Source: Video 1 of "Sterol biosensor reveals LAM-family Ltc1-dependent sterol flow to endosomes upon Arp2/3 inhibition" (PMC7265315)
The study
The authors express a genetically encoded fluorescent sterol sensor in living Schizosaccharomyces pombe cells, to follow where sterol-rich membranes are and how this changes under drug treatments and in mutants.

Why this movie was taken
It is the baseline description of the sensor in untreated cells growing on an agarose pad, at about room temperature. Cells express mCherry-D4H from the constitutive act1 promoter. D4H is a modified domain of a bacterial toxin that binds membranes containing at least about 20 mol% sterol. Spinning-disk confocal time-lapse, single channel, one panel, displayed with inverted contrast (darker means more mCherry signal). The clock (min:sec) counts from placing the cells on the pad and starts at 04:00. The last frame reads 00:00, probably because the minutes roll over at 60; with 29 frames this would mean about 2 min per frame, but the interval is not stated. Playback is 1,200-fold. No scale bar.

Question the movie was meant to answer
Where in the cell is the sterol sensor during normal growth, and does its distribution change over time?

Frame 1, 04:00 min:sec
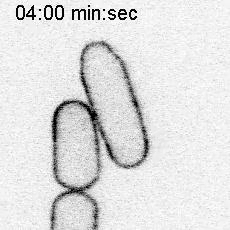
Fission yeast are walled rods that elongate at their ends and divide across the middle. Ergosterol, their main sterol, is made in the ER, and lipid-transfer proteins and vesicle traffic carry it to the plasma membrane, where it helps set membrane order and permeability. mCherry-D4H is made in the cytosol, so it reads the cytosolic face of membranes and binds only above a sterol threshold. The movie asks whether that accessible pool stays put as cells settle and grow on the pad.

Four minutes after mounting, the plasma membrane is the only clearly sensor-rich membrane. D4H outlines each cell, while the interior holds a faint haze, probably unbound sensor, with no distinct internal structures. The sterol pool is uneven along the cortex: the shorter whole cell is richest around its free end and adjoining flanks, whereas the longer cell carries more sensor in patches along its sides than at its poles. Filipin staining in other work finds sterols enriched at growing tips, but one frame cannot show which ends are growing here. The end-to-end pair are probably recently separated sisters, with rounded ends still touching. Where neighbours touch, two membranes overlap optically, so the stronger signal there need not mean more sterol.

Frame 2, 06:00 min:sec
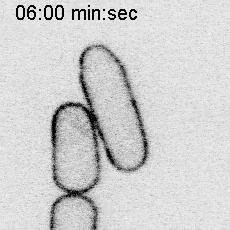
The sterol-rich pattern on the plasma membrane holds over these two minutes. The shorter cell keeps its strongest D4H signal around its free end and upper flanks, and the longer cell keeps a patch along the flank near its lower end, with weaker poles. No internal compartment has clearly acquired sensor. The whole field, including empty agarose, is greyer, so the greyer cell interiors do not show that D4H has left the membrane.

That persistence is informative: a freely mixing lipid pool could even out over micrometres in minutes. The unevenness is therefore probably maintained, either by slow lateral mixing, as reported for budding yeast plasma membrane, or by continual local delivery and removal. Two frames cannot separate these. Tip growth, typically a few micrometres per hour, would add only about 0.1 µm here, so this interval cannot show which ends are extending.

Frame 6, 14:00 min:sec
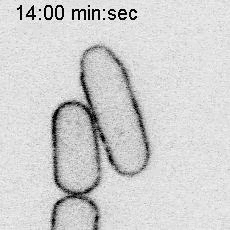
Both whole cells are now visibly growing, each mainly at one end. The longer cell's lower pole has advanced by about 7% of a cell width since 06:00 while its upper pole has hardly moved; if the cell is 3.5–4 µm wide, this is about 0.25–0.3 µm in eight minutes, a plausible rate for tip growth. The shorter cell's free end has advanced slightly less, and its sister-facing end is nearly still. The longer cell's advancing pole stays sensor-poor compared with the flanks, so in this cell growth and high accessible sterol do not coincide. New membrane may arrive below D4H's threshold, or endocytosis near the tip may remove sterol; the movie cannot distinguish these.

The cortical pattern is also beginning to change. The patches beside the longer cell's growing pole and the rim near its upper pole have weakened, while the mid-flanks remain rich. In the shorter cell, the free end was rich up to 12:00 and its apex is now slightly weaker, while D4H has extended down the outer flank, making the outline more even. No internal compartment holds sensor persistently; one spot in the longer cell at 08:00, possibly an endosome, was gone two minutes later.

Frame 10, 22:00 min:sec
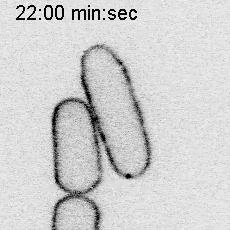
Both cells continue to grow from one end. The shorter cell's free end has advanced by just under a tenth of a cell width, about 0.3 µm on the earlier width assumption, while the end touching its sister has hardly moved. Newly divided fission yeast normally resume growth at the old end (PMC3475658), which fits the sister reading. This growing end still carries D4H, but its apex has been weaker than the shoulder since 16:00. Together with the sensor-poor growing pole of the longer cell, this suggests that accessible sterol does not simply track extension. The sister junction is also fading. Sterol left over from the division site could be leaving, but the rounded ends also seem to touch over a shorter stretch, so less membrane overlap may explain part of it.

The longer cell shows discrete sensor-rich spots: near its upper pole at 16:00, deeper in the lower half at 18:00, none at 20:00, then an intense one at the lower cortex at 22:00. These are probably mobile endosomes or secretory carriers passing through the thin optical section, although sensor aggregates are possible. If the first two are one object, it covered about two cell widths in two minutes. Disappearance need not mean dissolution, and the cortical spot could be a docked carrier or a membrane patch; this frame does not show fusion.

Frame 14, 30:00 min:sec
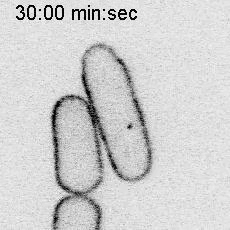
The two cells keep elongating without building up accessible sterol where they extend. The longer cell's lower pole has moved out by about another tenth of a cell width and the shorter cell's free end by somewhat less; the touching sister ends barely shift. The longer cell's poles stay D4H-poor beside rich flanks, and the shorter cell's growing apex remains weaker than its outer shoulder. Growth and sterol handling therefore probably combine to maintain this pattern, rather than tip growth simply depositing sterol-rich membrane.

The intense spot at the longer cell's growing pole is gone by 24:00 and leaves no lasting enrichment. It may have departed, left the optical section, or fused and dispersed. A spot appears inside the upper half at 26:00 and another in the lower half at 30:00, never more than one distinct spot per frame. One mobile endosome, carrier or sensor aggregate could explain them all: the longest jump, roughly 8 µm in four minutes, is modest for intracellular transport. Two-minute sampling cannot establish identity.

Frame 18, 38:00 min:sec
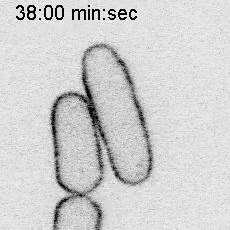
Both cells keep extending at one end while accessible sterol stays mainly in the plasma membrane. The longer cell's lower pole and the shorter cell's free end each advance by roughly 8% of a cell width, with little movement at the opposite ends, so growth remains one-sided. Near the longer cell's growing pole, accessible sterol moves with growth instead of staying on the same stretch of membrane: the D4H-rich patch on the side facing the shorter cell dims where it was and remains strong closer to the advanced tip. The patch therefore keeps its distance behind the apex. Secretion at the tip with retrieval in a wider zone drives membrane flow away from fission yeast tips in other work (PMC11437197) and could help position such a patch; this movie reports neither process. The shorter cell's sister-facing end weakens a little further.

The lower interior spot is gone by 32:00, and no distinct interior spot replaces it through 38:00. The carrier or aggregate may have left the optical section or fused, so the internal pool is at most sparse and intermittent here. By contrast, a D4H-rich site persists at the longer cell's upper shoulder, where the outline has a slight step and the sensor-poor pole begins. This could be a birth scar, which would make that pole the younger, non-growing end, but fluorescence alone cannot confirm it.

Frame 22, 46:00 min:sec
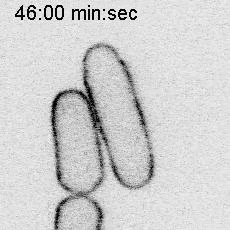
Growth and sterol handling are separating the longer cell's lower half into distinct cortical zones. Its lower pole advances by about a tenth of a cell width and the shorter cell's free end by somewhat less, while the opposite ends barely move. D4H-rich shoulders on both flanks stay just behind the longer cell's poor apex, and the membrane they have moved on from is now clearly sensor-poor, most obviously on the outer flank. The mid-flank patch and the rich site at the upper shoulder stay where they were. A domain that travels with the tip while others stay put is more likely positioned by the growth zone than carried passively on fixed membrane. Local delivery, removal or membrane flow could do this.

In the shorter cell, D4H extends over the apex as a cap at 46:00. The apex was still weak at 44:00, so this frame cannot show whether the cap lasts, and a small focal shift could produce it.

The upper-shoulder site still fits a birth scar. At 44:00 a faint streak reaches inward from the longer cell's flank, then is gone by 46:00. It could be a membrane tubule or a carrier moving during exposure. A faint mark also lies beneath the shorter cell's growing end at 44:00 and is gone at 46:00. Internal sensor remains sparse and transient.

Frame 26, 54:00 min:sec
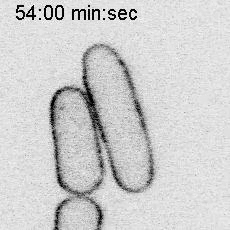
The zoned arrangement of accessible sterol holds while both cells keep growing from one end. The longer cell's lower pole advances by a little under a tenth of a cell width and the shorter cell's free end by about 5–7%, with the opposite ends nearly still. In the longer cell, the D4H-rich shoulders have moved forward with the pole, and the outer flank behind them remains poor. The shorter cell's cap was brief: by 48:00 its apex is back to the weaker level seen before 46:00 and stays there, while the outer shoulder stays rich. The growing end thus loses enrichment without visibly stopping, so extension does not need a rich apex. Local sterol removal, or dilution by newly delivered sterol-poor membrane, could do this, though a passing focal shift could have made the cap itself.

A faint spot appears inside the longer cell's lower half at 50:00 and is gone at 52:00. At 54:00 a weak spot lies beneath the shorter cell's rich outer shoulder. If it is real, like the similarly faint mark at 44:00, sparse internal carriers, probably endosomes, are not peculiar to the longer cell, but its faintness makes this tentative.

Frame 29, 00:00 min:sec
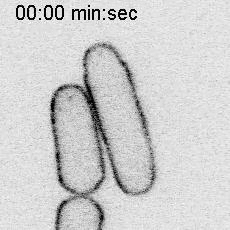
At one hour (the clock has rolled over from 58:00), both cells are still growing mainly from one end, and accessible sterol remains chiefly in the plasma membrane. The longer cell's lower pole and the shorter cell's free end each advance by about 5–6% of a cell width. The shorter cell's growing apex stays weaker than its outer shoulder, so extension still does not require a lasting D4H-rich cap. The longer cell's D4H-rich upper shoulder still lies about half a cell width from the upper pole, which further fits a birth scar beside an end that has not grown.

Faint internal signal recurs near the shorter cell's growing end: small marks at 56:00, a diffuse patch under the apex at 58:00 and a small spot there at 60:00. This makes the spot at 54:00 more believable, although this end also held some haze in the first minutes and a faint mark at 44:00, so internal signal there is not new. Endosomes or secretory carriers near the tip could explain it, as could the edge of the domed membrane blurring into the section.

Over the hour, untreated cells keep their accessible sterol at the plasma membrane. Its longer-lasting rearrangements take tens of minutes: the longer cell's rich shoulders travel with the growing pole and leave poorer membrane behind, while the mid-flank patch and the presumed scar stay in place.

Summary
Fission yeast make ergosterol in the ER and move it to the plasma membrane by lipid-transfer proteins and vesicles. D4H, made in the cytosol, reports where the cytosolic face of a membrane has enough accessible sterol to bind it. From 04:00 to one hour, the plasma membrane is the main sensor-rich compartment, over a faint interior haze that is probably unbound sensor. Both whole cells extend mainly at one end throughout, by about 0.6 (longer) and 0.5 (shorter) of a cell width. The longer cell's poles, including the growing one, are mostly poor. Rich shoulders just behind its growing apex travel with it and leave a poorer stretch, while a mid-flank patch and a probable birth scar stay in place. The shorter cell's free end starts rich, is weaker at its apex from about 16:00 and stays so apart from a brief cap at 46:00. Its sister junction fades until about 36:00, perhaps partly through reduced overlap. Single spots appear in the longer cell between 08:00 and 50:00, with fainter marks near the shorter cell's growing end at 44:00 and from 54:00. Local delivery, removal and membrane flow could shape the domains, but the movie resolves none of them.

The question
The movie answers location clearly and change over time partly. The sensor is at the plasma membrane throughout (04:00, 14:00, 30:00, 46:00, one hour), unevenly distributed, with only sparse, transient internal signal, most distinct at 22:00 and 30:00. There is no lasting shift to an internal compartment; the study's CK-666 movie, where many bright internal spots replace the outline, shows that the sensor would reveal one. Within the membrane the pattern changes over tens of minutes, best seen at the longer cell's lower flank at 06:00, 30:00 and 54:00 and at the shorter cell's free end at 06:00 and 22:00. Apical enrichment is neither constant nor common to both cells. Two whole cells, neither seen dividing, cannot establish a general rule or show the division site. Possible focal drift, one optical section, overlap at contacts and two-minute sampling leave small changes and their cause uncertain.

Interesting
1. Growth and accessible sterol at the apex are uncoupled, yet growth seems to position sterol: the longer cell's tip extends while D4H-poor, and its rich shoulders keep pace behind it. In other work, secretion at the tip with endocytosis in a wider zone drives membrane flow away from the tip (PMC11437197); that or local sterol removal could explain this. I am fairly sure of the pattern, not of the cause. Test: z-stacks with a general membrane marker and an exocyst or active-Cdc42 marker, then acute endocytosis block.

2. The longer cell grows almost only at one end although, on an assumed width of 3.5–4 µm, it reaches about 12–14 µm, beyond the roughly 9 µm minimum for starting bipolar growth (PMC3475658). Mounting stress, a quirk of this cell or the sensor itself could delay that switch. Moderately sure. Test: calibrated lengths, calcofluor staining of birth scars, and cells with and without D4H.

3. Internal spots are rare and brief. They could be endosomes, secretory carriers or sensor aggregates. If the spots at 16:00 and 18:00 are one object, it moved about 7–8 µm in two minutes. I am confident of the brightest spots, tentative about the faint marks near the shorter cell's growing end. Test: faster two-colour imaging with endosome and secretory-vesicle markers, plus a non-binding D4H mutant.

